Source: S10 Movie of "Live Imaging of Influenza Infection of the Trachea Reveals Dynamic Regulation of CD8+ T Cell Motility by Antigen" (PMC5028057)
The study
The authors set up the trachea of living, anaesthetised, ventilated mice as a site for intravital multiphoton imaging, and measure how CD8+ T cells move in the infected tissue on different days after influenza infection.

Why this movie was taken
It is one of a series of 3D animations, one per imaging day; this one is day 8 after infection (title card "DAY 8"). C57BL/6 mice received GFP-expressing OT-I CD8+ T cells, which recognise the OVA peptide siinfekl, and were then infected intranasally with X31-OVA-I influenza virus carrying that peptide. Green: transferred OT-I-GFP T cells. White: second harmonic signal from the outer collagen sheath of the trachea. Single panel, a 3D reconstruction in a gridded box that is rotated to give a side view, so some apparent motion is the change of viewpoint. A colour bar marked "Time" is partly visible at lower right; its use is not explained. Frame interval and scale are not stated.

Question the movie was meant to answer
Where in the depth of the tissue are the T cells relative to the outer collagen sheath at day 8, and how do they move, if at all?

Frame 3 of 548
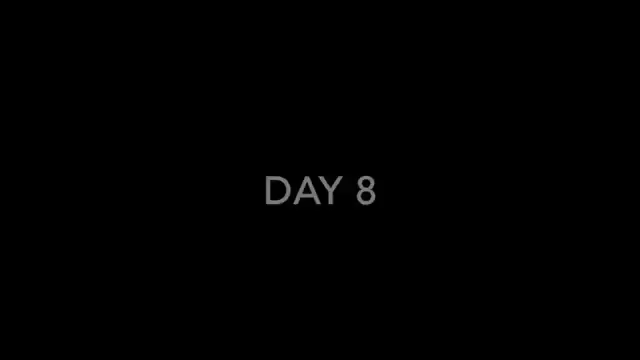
The system is the wall of a living mouse's windpipe eight days into influenza infection, with virus-specific killer T cells in it. From the lumen outward, the wall has a ciliated epithelium, where influenza mainly replicates, a lamina propria with capillaries and venules, then cartilage rings and an outer collagen sheath. Fibrillar collagen gives the second harmonic signal without a label, so the sheath marks the outer face of the organ and gives a reference for depth.

The transferred OT-I cells carry a receptor for siinfekl presented on the MHC class I molecule H-2Kb, and X31-OVA-I makes infected cells present that peptide. In mouse influenza generally, such CD8+ T cells are primed and multiply in draining lymph nodes, enter the airways from the blood about a week after infection, and kill infected cells through perforin, granzymes and death-receptor ligands. Day 8 therefore probably falls near the peak effector response, as virus is being cleared.

The experiment asks whether the cells lie near the sheath or deeper, toward the epithelium, and whether they crawl in search of targets or stop, perhaps on antigen-bearing cells. So far only the "DAY 8" title is shown, which fixes the stage of infection; no cells or collagen are visible yet.

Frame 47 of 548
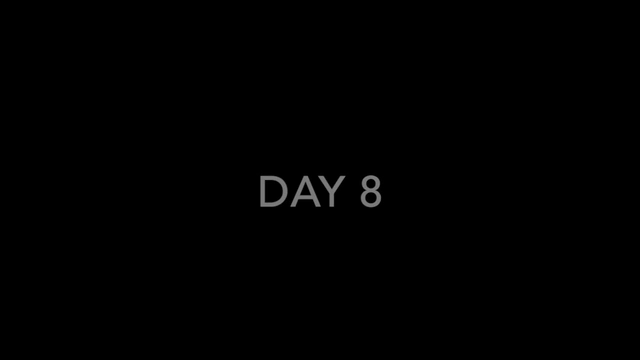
The T cells and the collagen sheath have not yet come into view: the movie still shows only its "DAY 8" title, now fading out, so this interval says nothing about where the OT-I cells sit or whether they move.

Two readings are worth keeping apart once the tissue appears. OT-I cells crawling through the lamina propria in search of infected cells would each change position relative to the sheath and to one another, at perhaps several micrometres per minute, as effector T cells do in other inflamed tissues. OT-I cells held by siinfekl–H-2Kb on target cells, or by integrins gripping matrix or epithelium, would instead stay put or jiggle in place. Breathing, or the turning of the reconstruction, would carry cells and collagen together, so only displacement relative to the sheath will count as migration.

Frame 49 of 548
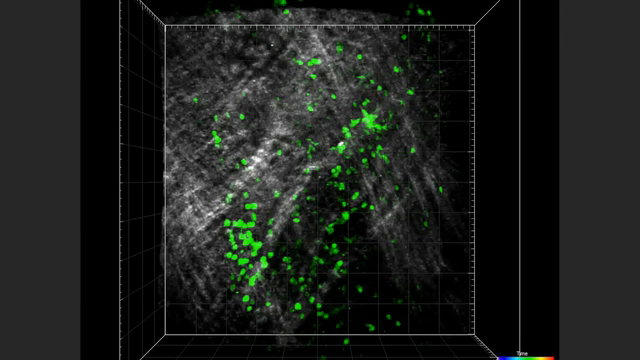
By day 8 the virus-specific killer T cells have entered the tracheal wall in force: roughly a hundred or more OT-I-GFP cells now appear together with the collagen sheath. They are unevenly spread, with a crowded patch of separate, mostly rounded cells, a tight clump where several probably touch, and singles scattered between. Such patchiness could reflect foci of infected epithelium, local CXCL9 and CXCL10 that draw in CXCR3-bearing effectors, exit points from venules, or division on site; nothing here marks virus or vessels to decide.

The sheath's collagen runs in oblique bundles with a wedge of little signal between them, where many T cells show. The collagen there may be sparse or lie outside the imaged volume. Because we look through the tissue nearly face-on, overlap with fibres does not place a cell in the sheath. Rounded shapes hint at slow or arrested cells, but one view of the tissue cannot show movement.

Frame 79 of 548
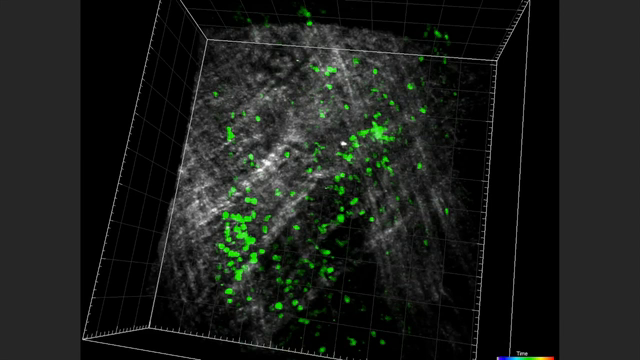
The OT-I cells show no migration of their own over this interval. The clump, the crowded patch and the scattered singles keep their shapes and order among neighbours while the whole block of trachea turns. This is what one held time point would look like, so it is not evidence that the cells have arrested on targets.

The turn does begin to separate layers. A bright speck in the collagen channel that touched a T cell face-on now stands clear of it. About half of the T cells that can be followed rise slightly against the fibres around them, and almost none sink, which fits parallax between different depths better than dozens of cells crawling in step. Many killer T cells therefore probably lie off the plane of the fibres, on the side that faced us at first, at a level such as the lamina propria or epithelium. The crowded patch is the exception: it moves with the collagen near it, so its depth is not yet told. Which face of the sheath is the lumen side needs the side view or outside knowledge.

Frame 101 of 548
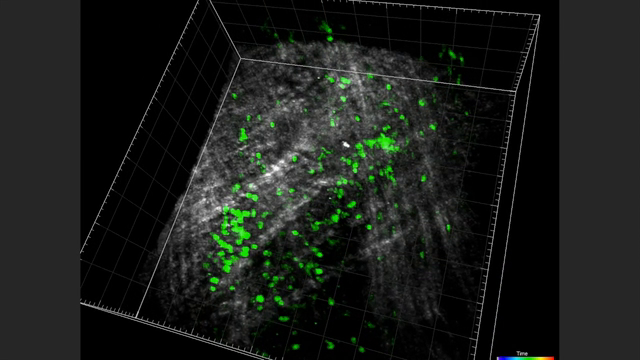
The OT-I cells again show no crawling: the clump, the crowded patch and the singles keep their shapes and neighbours as the view tilts. This still reads as one fixed moment in the tissue, so it does not test whether antigen or adhesion has stopped them. Most cells are rounded, but a few near the brightest collagen bundle are elongated or forked, which could mean polarised, migrating cells or simply two cells in contact.

The sheath's far margin now shows as an arc, so the collagen is curved and each T cell's depth must be judged from the fibres nearest it. Judged that way, about half of the cells that can be followed again rise against the local collagen and few sink, so a layer on the viewer's side of the sheath is becoming likely. The crowded patch still does not separate from the collagen beside it, and it could lie close to the sheath.

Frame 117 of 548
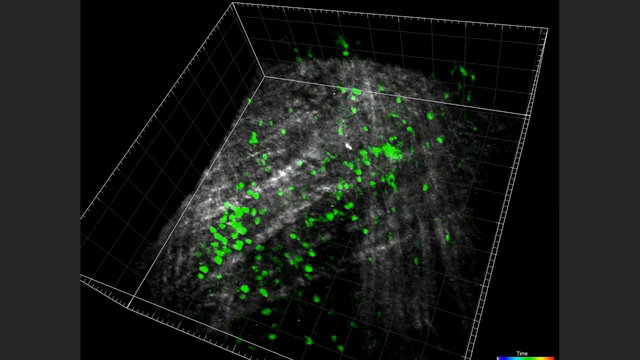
The OT-I cells still show no migration. The forked and elongated cells beside the brightest collagen bundle keep their outlines as the tissue tilts, as do the clump and the rounded singles. Crawling effector T cells typically reshape within about a minute as the leading edge extends and the rear retracts. Such a complete lack of change across the whole population therefore still fits one held time point better than widespread arrest on antigen.

The tilt is more informative about depth. A few T cells project past the far curved margin of the sheath, with a dark gap between, so those cells probably lie off the fibrillar collagen there rather than embedded in it, unless the local collagen signal is simply too weak to detect. Whether they occupy the epithelial or outer side is undecided. Many others still overlap fibres along the line of sight, and the crowded patch shifts little beyond what the turn explains, so its depth remains open.

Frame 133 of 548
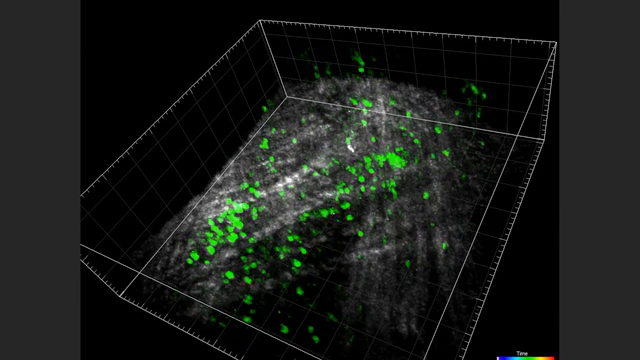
The OT-I cells still show no crawling. The clump, the crowded patch and the scattered singles keep their order as the tissue tilts toward a side view, and the small changes in outline match foreshortening. As before, this looks like one held moment and cannot test arrest on antigen.

What the turn adds is depth. One or two T cells that lay on the sheath's lateral edge now stand clear of it, and the gap between the far margin and the cells beyond it persists, although tilting should compress distance across the tissue. They are not alone: more than half of the cells that can be followed rise against the collagen around them, so much of the population probably sits above the fibres, toward our first viewpoint. The study's companion day 8 movie shows this same field and describes that viewpoint as inside the trachea, so raised cells would be on the mucosal side. Meanwhile the bright speck and a T cell nearby close up on each other through tilt alone, a reminder that apparent contact here is not cell–matrix contact. The crowded patch still overlaps collagen and remains unplaced.

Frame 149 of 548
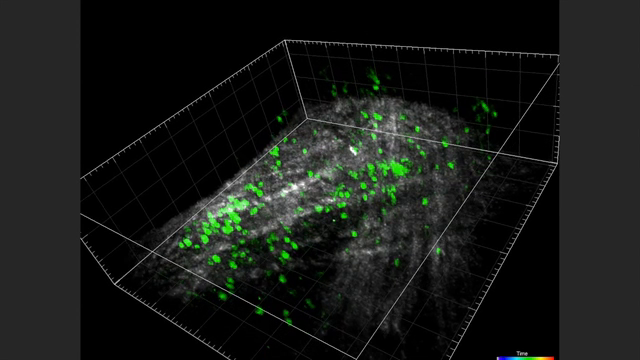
The OT-I cells still hold their order and neighbours, so the data look like the same held moment in the tissue, and neither crawling nor antigen-driven arrest can be read from them.

The continuing tilt strengthens the case that T cells lie off the sheath. The pair beside its lateral edge now stands farther from the fibres, the cells beyond the far margin keep their gap even though distances across the tissue are shortening, and more than half of the cells that can be followed rise against the collagen near them. Cells raised above the collagen, toward our first viewpoint, would do this. Because that viewpoint is described as inside the trachea, these cells are probably in the mucosa, where they could reach infected epithelium. Weak collagen signal at the edges could still mislead.

The crowded patch has closed on the brightest bundle. It now begins to rise slightly with the others, but foreshortening and turning could produce much of that, so its depth and that of the cells in the collagen-poor wedge are still uncertain.

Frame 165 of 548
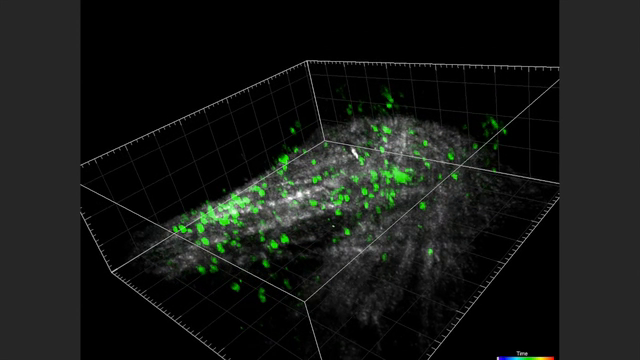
The OT-I cells still show no crawling: the clump, the crowded patch and the singles keep their order while the tissue tilts smoothly. This remains one held moment, so it cannot separate search from arrest on siinfekl-bearing targets.

The depth evidence now reaches beyond a few outliers. A small T-cell group that overlapped the sheath's lateral edge has come to straddle its outline, and the crowded patch has ridden up over the brightest bundle toward that same edge. Cells raised above the fibres, toward the original viewpoint, would shift this way, so part of the patch probably lies against or just above the local collagen. As that viewpoint is described as inside the trachea, these cells would be on the inner face of the sheath, toward the lamina propria and epithelium. Turning of the curved sheath could still contribute.

The bright collagen-channel speck lengthens with tilt, so it extends through depth or is axially blurred. T cells in the collagen-poor wedge remain unplaced.

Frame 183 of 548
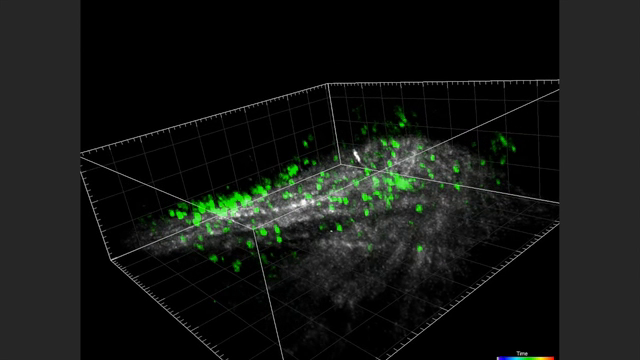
Many of the virus-specific killer T cells occupy a distinct layer on one face of the collagen sheath. The crowded patch, which mostly overlapped the brightest bundle, now forms a raised band along and above the sheath's edge, while the bundle reappears beneath it. Because the patch rises as a group during a smooth tilt and its cells keep their order, this is depth being revealed, not crawling. It extends the frame 165 reading from part of the patch to most of it, although axial blur probably exaggerates the band's thickness.

The layer lies on the side of our first viewpoint, described as inside the trachea, so it is probably mucosal. In a day 7 trachea from the same study with labelled vessels, the larger vessels run just inside the sheath and most T cells lie beyond them, farther from the collagen. The same order is likely here, but no epithelial or vessel label shows it.

Other OT-I cells still overlap collagen or lie low in the collagen-poor wedge, so the population may span several depths. Arrest on antigen remains untested.

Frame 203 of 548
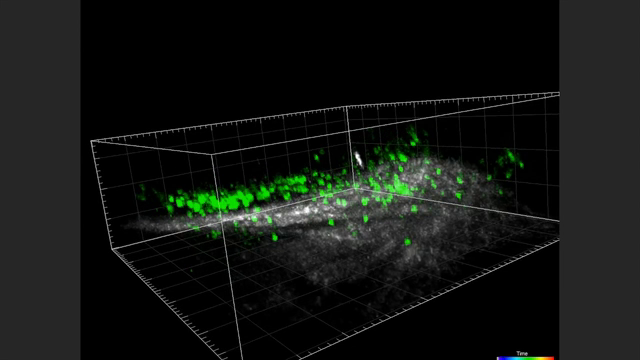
Most of the virus-specific killer T cells sit in a layer beside the collagen sheath rather than within it. As the view nears edge-on, the crowded patch lifts clear of the brightest bundle, leaving a thin dark gap along part of its length. The bundle itself narrows to a thin sheet, so the separation is real depth, though axial blur thickens the cell band. The gap probably contains tissue that gives no second harmonic signal, such as loose stroma and vessels just inside the sheath.

T cells in the collagen-poor wedge rise toward the sheath's edge with the tilt, so I read too much into their low position at frame 183: much of it was viewpoint, and fewer cells may lie beyond the sheath. Over the domed part, the clump still overlaps collagen while several cells stand above it.

The cells keep their order, so crawling or arrest remains untested.

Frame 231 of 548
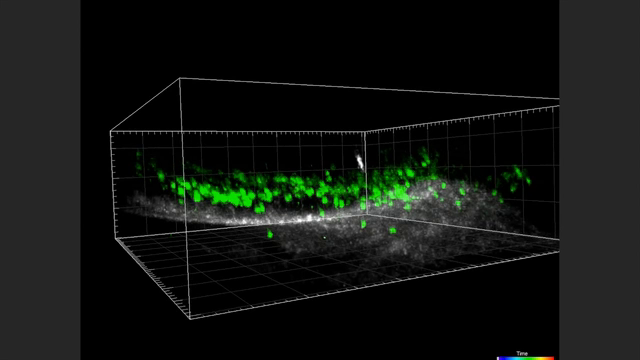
Nearly all the virus-specific killer T cells now lie in one layer, several cells deep, on a single side of the collagen sheath. As the view becomes almost edge-on, the brightest collagen narrows to a thin sheet, and most cells that appeared below it at frame 203 rise to or above its edge. Only about three singles still project below, and they may simply be nearer the viewer.

The band follows the sheath's contour, largely separated from it by a dark gap but still overlapping collagen on the domed part. This suggests T cells spread through a tissue compartment parallel to the sheath, such as the lamina propria or epithelium, where infected cells would be within reach.

The sheath is concave toward the cells along much of the band, as an outer wall seen from within would be, which agrees with the inside viewpoint given for this field. The mucosal side is therefore the best reading, though no epithelial marker confirms it. The cells keep their order, so migration remains untested.

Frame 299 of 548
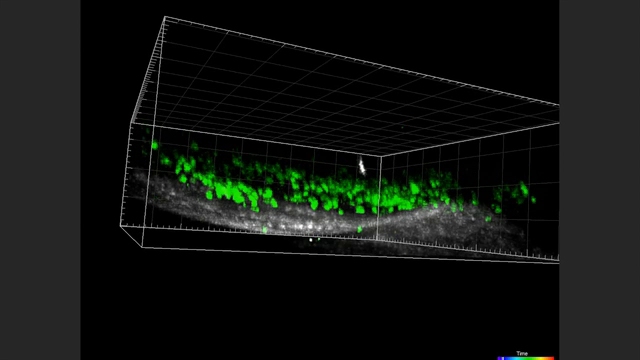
The killer T cells now begin to move. The first moment is held until frame 268, then the tissue changes in two abrupt steps, at frames 269 and 294, with the marker on the "Time" bar advancing. In the second step the view is almost still and the collagen hardly alters, yet about a third of the T-cell signal changes place, with cells throughout the band shifting or changing outline, mostly by less than a cell width. The same field appears in the study's companion day 8 movie with a clock, which puts such steps about 83 s apart. Small shifts at that interval fit cells probing or crawling locally, perhaps while scanning for siinfekl on infected cells. Two steps are too few to call it migration or tethering.

The population still lies on the concave, probably mucosal, side. Its dimmer cells are mostly those farthest from the collagen, as expected if light entered through the sheath and weakened with depth. The gap seen at frame 231 is now largely hidden by overlapping collagen, so its width depends on viewpoint. Of the three singles at the sheath's far edge, two keep their places. The third is gone at the first step, leaving only a faint remnant nearer the band, so it moved or fell below detection.

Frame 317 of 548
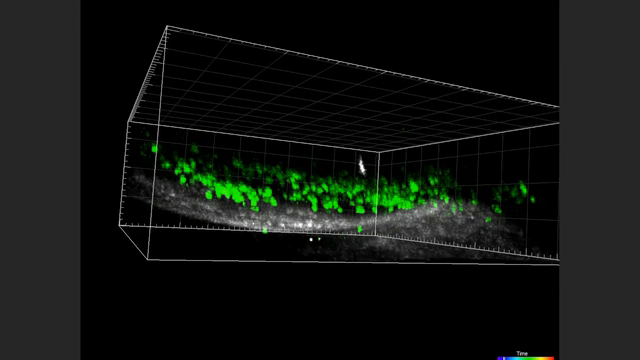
The killer T cells show no crawling here, because no new moment of tissue is shown. The clump keeps its lobes, the loose ring of cells near the band's end keeps its arrangement, and the singles hold their neighbours while the tissue tilts slowly; none of the abrupt changes that marked an advance at frames 269 and 294 occurs. This neither shows nor excludes arrest on siinfekl-bearing cells, and it does not count against the small movements already seen.

The tilt does support the layering. The collagen narrows into a more sharply bounded sheath, while nearly all OT-I cells remain in their band on its concave, probably mucosal, side. One single that overlapped the sheath's far margin now sits at its very edge, so a rare cell may lie on the outer side, perhaps in adventitia, although position toward the viewer could explain it.

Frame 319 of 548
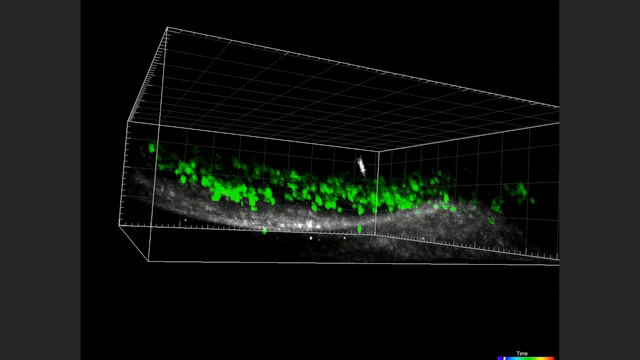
The killer T cells move again, locally, against a nearly still sheath. The tissue only tilts slightly and then changes in one abrupt step, the third advance in time, about 83 s by the companion movie's clock. In that step a cell at the edge of the clump shifts by about one cell width and joins it, the clump's outline is recast, and cells in the loose ring reshape. The two singles at the sheath's far margin stay put, so whole-tissue motion or a change of view does not easily explain this. Well over a third of the T-cell signal changes place, as in the earlier steps, so the movement is widespread though short.

Short, uneven shifts fit effectors probing or crawling locally, perhaps scanning for siinfekl–H-2Kb, while others may be held by antigen or adhesion. One step cannot give direction. Changes among the dim cells far from the collagen could be weak signal or breathing. The layer itself stays on the concave, probably mucosal, side.

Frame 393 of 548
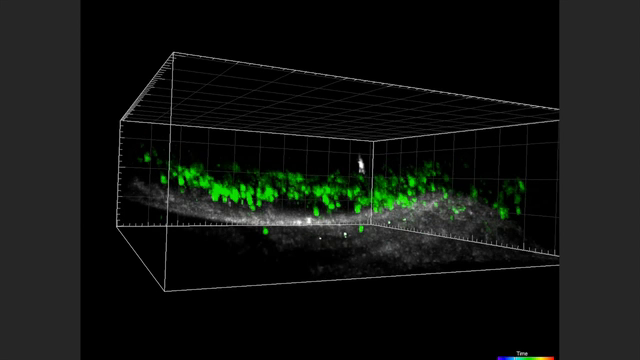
The killer T cells divide into stayers and movers, with no drift through the wall. The view turns early in the interval, then holds still while the cells keep changing through five advances in time, about 7 min, so these later changes belong to the tissue or its signal. Against the steady sheath, the two singles at its far margin and several bright cells along the band's lower edge stay within about a cell width. Cells inside the band regroup, and a small group at the far end of the domed part rearranges, perhaps by about a cell width.

This side view hides steps taken along the line of sight. Face-on in the study's companion movie of this field, roughly four in ten cell positions stay occupied, within 5 µm, through these same minutes, against about one in twenty by chance; the rest are vacated at some point. That suggests that some cells crawl or probe while others are held, probably by siinfekl–H-2Kb on targets or by integrin adhesion. Flicker among dim cells farthest from the collagen may only be weak signal. The band stays on the concave, probably mucosal, side, with no net movement toward or through the sheath.

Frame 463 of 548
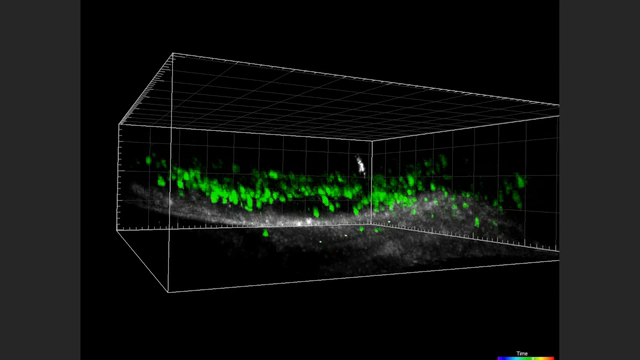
The killer T cells show mixed behaviour: many keep to small areas, but at least one at the far end of the domed part seems to crawl persistently. It leaves the small group there and, over about five advances or 7 min, ends about three cell widths away over the collagen. If a cell is about 10 µm wide, that is roughly 4 to 5 µm per minute. A fainter second cell comes to rest beyond it, also over the collagen. The sheath is nearly still until a slight late tilt, and the other cells on the dome do not travel with it, so this looks like migration. Swapping between similar cells remains possible, as does movement along the surface rather than toward the sheath.

Meanwhile the cells hanging from the band's lower edge and one single beyond the sheath hardly move, while cells inside the band reshape. This suggests searching cells alongside others held, probably by siinfekl–H-2Kb or integrins, though the band as a whole still does not drift.

The other single fades, which could be reshaping, leaving focus or weak signal, and a second small body appears beside it. Specks below the sheath come and go too abruptly to count as cells.

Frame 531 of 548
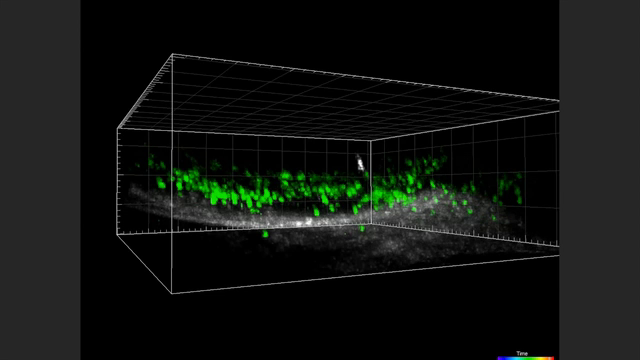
The killer T cells mostly work within small areas, a few travel, and the band as a whole moves neither toward nor through the sheath. Cells along the band's lower edge and one single beyond the sheath hold position, apart from a slight shift of view, while cells deeper in the band regroup. The population is also quieter than when playback began: each advance now moves about a quarter of the T-cell signal, against more than a third at first. This could be cells settling on targets or surfaces, but cooling, anaesthesia or light exposure could slow them too.

The travelling cell over the domed collagen goes a little farther, then turns outward by about two cell widths until it lies close beside the fainter, stationary cell. It stays near for a few minutes and ends displaced back toward the dome by one to two cell widths, smaller and dimmer, so its identity at the end is uncertain. Approach, pause and return would fit a search for siinfekl–H-2Kb.

The single that faded by frame 463 was not simply lost: two small bodies there draw together and one remains, which could be a cell reshaping, two cells overlapping, or one leaving.

At day 8, then, OT-I cells mainly occupy a layer inside the sheath. Whether they are killing targets is not shown.

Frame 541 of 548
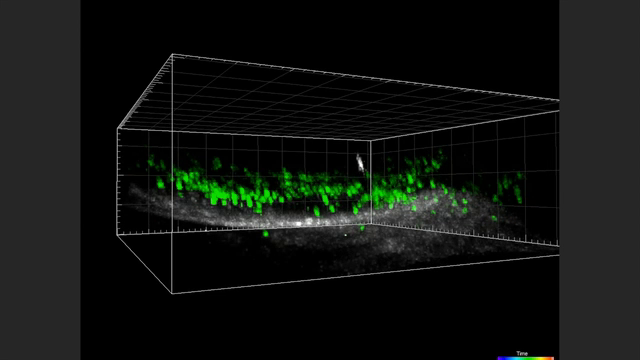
The killer T cells make one more short, local rearrangement and do not drift through the wall. The tissue is held for almost the whole interval, then changes in a single step, so this is one advance in time and gives no speed. In that step, a ragged body just beneath the band becomes more compact and shifts by less than a cell width, as a probing cell might. One of the few cells over the domed collagen moves by about a cell width, while its outermost neighbour stays put. Both singles beyond the sheath and several cells on the band's lower edge also hold position, which again fits tethering by siinfekl–H-2Kb or integrins.

Two bright cells on the band's far side give way to dimmer, scattered signal. The bright collagen spots and the collagen-channel speck change in the same step, so slight tissue or focus shift may contribute, and I would not read this as cells leaving or dying.

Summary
By day 8 of infection, virus-specific killer T cells have entered the tracheal wall, where effectors of this kind are known to kill infected cells and help clear virus. From frame 49, roughly a hundred or more OT-I-GFP cells appear with the collagen sheath: one crowded patch, a tight clump and scattered singles. Through frame 268 a single moment is held while the view turns, so apparent shifts are viewpoint and not crawling. The turn shows a layer several cells deep on one side of the sheath, clear by frame 231, with a few singles beyond it. Time advances from frame 269, in 25 steps that a companion movie of the same field puts about 83 s apart, some 34 min in all. Cells shift or reshape at every step. Many stay within small areas, and one probably travels about three cell widths over the domed collagen, approaches a stationary neighbour and then seems to turn back (frames 428–531). The population becomes quieter with time, and the layer does not drift. Search mixed with holding by siinfekl–H-2Kb or integrins would explain this, but neither is labelled.

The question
The movie answers depth fairly clearly and movement only partly. Most OT-I cells lie in a band next to the sheath on its concave side, with few cells apparently within or beyond it (frames 231, 319, 541). The face-on view is described in the companion movie as from inside the trachea, so this is the mucosal side, the lamina propria or epithelium; without an epithelial marker, I cannot tell which. The cells do move, mostly by about a cell width or less per step (frames 269–541), with one probable longer excursion and several nearly stationary cells. Face-on, about four in ten cell positions stay occupied through an early 7 min and about seven in ten through a late one, so movers and stayers coexist and the share of stayers grows. Side-on overlap hides identities and movement along the line of sight, so true arrest cannot be judged here.

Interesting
1. T cells are unevenly spread along the wall, with a crowded patch and a tight clump (frames 49–117). They could mark infected foci, chemokine-rich sites, exit from venules or local division. The pattern is clear but its cause is unknown. Reporter virus, vessel dye and EdU labelling would separate these.

2. The cells quieten during the recording: more than a third of their signal changes place per step at first, and about a quarter late on (frames 269–541). Engagement with antigen or adhesion could do this, but so could cooling, anaesthesia or light, and a day 9 recording shows a smaller fall. I have moderate confidence in the slowing and low confidence in its cause. A second field imaged fresh after the same time under anaesthesia, and H-2Kb–siinfekl blockade, would test it.

3. Several cells nearest the collagen hold position while cells deeper in the band regroup (frames 393–541). Collagen-binding integrins such as CD49a, or local antigen, might hold them. I have low confidence, because crowding and weak signal make the deeper cells hard to follow. 3D tracking by distance from the sheath, with CD49a blockade and non-specific T cells in the same tissue, would test this.

4. Three singles sit at or beyond the sheath's far side at first; one vanishes from its place at frame 269, one stays put and one changes ambiguously (frames 231–541). They could be adventitial cells, perhaps arriving or leaving by outer vessels. I have low to moderate confidence, since they may simply be nearer the viewer. Optical sections with vessel and lymphatic labels would settle it.

